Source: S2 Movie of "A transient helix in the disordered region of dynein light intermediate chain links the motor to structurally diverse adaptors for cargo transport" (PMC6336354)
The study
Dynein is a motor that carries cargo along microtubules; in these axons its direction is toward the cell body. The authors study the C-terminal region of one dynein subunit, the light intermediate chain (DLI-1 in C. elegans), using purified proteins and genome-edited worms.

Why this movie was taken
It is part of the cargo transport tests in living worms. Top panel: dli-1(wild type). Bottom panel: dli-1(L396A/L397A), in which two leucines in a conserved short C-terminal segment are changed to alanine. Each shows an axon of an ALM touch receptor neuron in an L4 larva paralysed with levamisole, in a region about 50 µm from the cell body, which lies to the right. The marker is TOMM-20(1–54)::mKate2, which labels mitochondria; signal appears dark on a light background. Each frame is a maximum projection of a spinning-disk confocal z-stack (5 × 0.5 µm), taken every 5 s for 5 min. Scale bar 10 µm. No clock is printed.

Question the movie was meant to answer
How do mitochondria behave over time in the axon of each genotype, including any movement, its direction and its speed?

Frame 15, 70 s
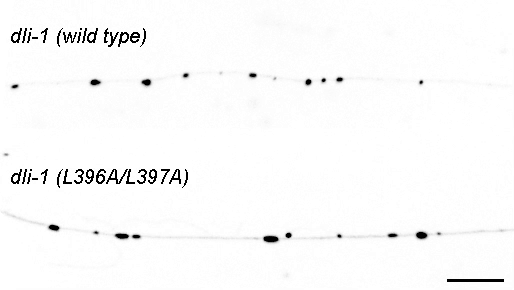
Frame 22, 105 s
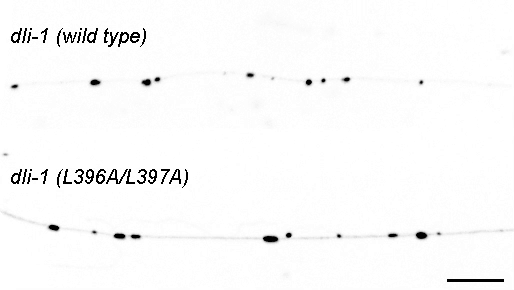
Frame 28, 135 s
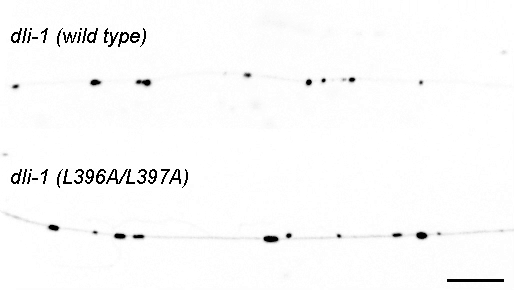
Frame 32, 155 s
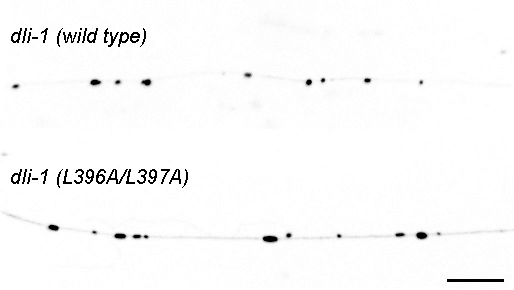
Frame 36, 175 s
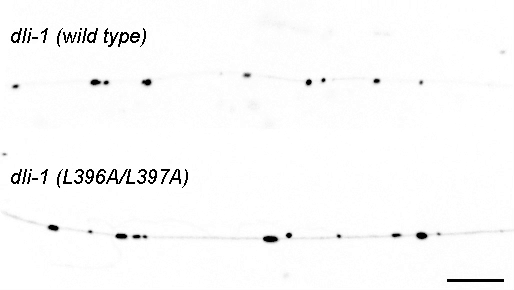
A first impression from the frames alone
Several short mutant events may be one small mitochondrion passing somaward through two docked ones. Seen: at 55-65 s the inner of two small puncta moves somaward and is no longer separate from the large mitochondrion at 70 s. At 95-100 s a small piece appears on the somaward side of that same mitochondrion, and it is gone by 105 s. The next rod then looks longer at 120-150 s. At 155 s a punctum of similar size lies beyond it and creeps on, reaching its furthest point by about 230-245 s. The order, size and direction fit one path of about 8 µm in about 3 min, near 0.04 µm/s. Inference: the notes treated these as separate fusion, fission and creep events. If they are one transit, the mutant has a slow but persistent somaward mover that resembles the wild-type outward passages, and 'no sustained somaward run' would need revising. Identity is not proven, because the piece is hidden for about 25 s and then about 45 s.

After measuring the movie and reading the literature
Small mutant mitochondrion passes two parked ones
In one worm axon with a weakened dynein subunit, a small mitochondrion very probably moved about 9 µm toward the cell body past two parked mitochondria, each of which looked bigger while it was there and returned to near its earlier size; this is ordinary stop-and-go transport that the paper's own kymograph already plots.

Two needed tests cannot be run here: following the small mitochondrion while it is hidden, and detecting exchange of material. The claim is therefore one probable transit in one mutant axon, past two parked mitochondria.

What is seen is a chain of events that could be separate fusions, fissions and creeping. An elongated mitochondrion divides at 50-55 s. Its inner daughter turns toward the cell body, merges optically with a large parked mitochondrion at 70 s, and a spot appears on the far side at 95-100 s. That spot joins a parked rod at 105 s, and a punctum leaves the rod at 155 s, goes furthest at about 230-255 s and then slips back.

The bookkeeping test favours one journey. The rod's area is 22-23 px before, 31-35 px during and 21-23 px after; the large mitochondrion also swells and returns. Their net changes, -1.9 % and -3.9 %, are within general fading, whereas a budded punctum would have cost the rod about 11 units. The wild-type outward mover gives the same gain and return at 2 of 3 parked bodies it meets; the third lies at the frame edge and is unresolved.

Some measurements weaken the reading. At 75-85 s less than half of the punctum's signal is visible inside the large body, as expected from a clipped display but not a proof of conservation. One uninvolved neighbour fluctuates by up to 4 units, close to the large body's gain of 5.7. Punctum brightness is saturated and identifies nothing. I hold the single transit at about 85 %, with fusion and exchange the main rival.

The first reader's estimate of path and net speed holds (8.7 µm, 0.046 µm/s), but 'persistent' does not: phases near 0.12 µm/s alternate with long dwells and a final reversal. The wild-type outward mover is about three times faster, so the likeness is in crossing parked mitochondria, not in kinetics. The motor is untested.

The source paper plots this axon in Fig 7F, with the pieces of the track visible and unannotated. Its S8 Fig finds the retrograde-moving fraction unchanged in the mutant, so a somaward mover is expected. Any note of 'no sustained somaward run' in this axon should become 'one stop-and-go somaward transit, probable'; the paper's conclusions stand. Crossing and transient fusion of moving with stationary mitochondria are known from fly axons (PMC4705540). What remains is one well-measured, ordinary example.

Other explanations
1. Transient fusion with exchange (kiss-and-run), where the piece that leaves is a similar-sized part of a merged organelle: about 11 %. Same motion and mass balance; one outer-membrane colour and saturation cannot separate it.
2. Unrelated fusion, fission and creep, with the large body or rod budding the emerging punctum for good: about 3 %. Predicts a lasting gain in the large body and a lasting loss in the rod of about 11 units; measured changes are about -1 unit each.
3. Focus change, drift or compression: about 1 %. Three of four uninvolved bodies stay within about ±1.4 units in sliding windows, but one (x 288) does fluctuate by ±4; lengths, gaps and positions do not depend on brightness alone.
4. Passive sliding: unlikely for the fast phase, since neighbours stay put; not excluded for the late slow creep. This concerns cause, not identity.

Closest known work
Nearest opened: PMC4705540 (passages). Drosophila larval axons: moving mitochondria fuse with, or combine fusion and fission with, stationary ones (27 of 35 events), and others are proposed to simply pass by. Same: small mover meets larger parked ones. Differs: other organism and genes; here no lasting size change in 2 of 2 parked bodies. What is left as new: only that one such crossing, somaward, occurs in one dli-1(L396A/L397A) axon.
PMC6336354 (source, opened): plots this axon; does not mention the crossing.
PMC5997755 (passages): C. elegans touch neurons, mitochondrial density and transport in dynein-pathway mutants including dli-1; crossing not described in the passages read.
PMC8216566 (passages): theory of movers passing or transiently fusing with stationed mitochondria.
PMC2771091 (kiss-and-run): tried, not readable; known only as cited in PMC4705540.

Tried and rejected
First crop missed the axon; first wild-type control used the wrong rows; both redone. First template script failed, rerun. Punctum brightness before and after (13.6 against 12.9-13.8) was dropped as identity evidence: peaks saturate and an unrelated spot gives 12.9-14.0. Position inside the large body at 75-85 s cannot be read. Whether the punctum goes beside or through cannot be resolved. In a check, windows for bodies that overlap another visit (large body in the rod window, rod in the large window, wild-type bodies in each other's windows) have contaminated baselines and were not used; x 420 in wild type fades by 22 % in one window. S1 Movie kymographs do not test this.

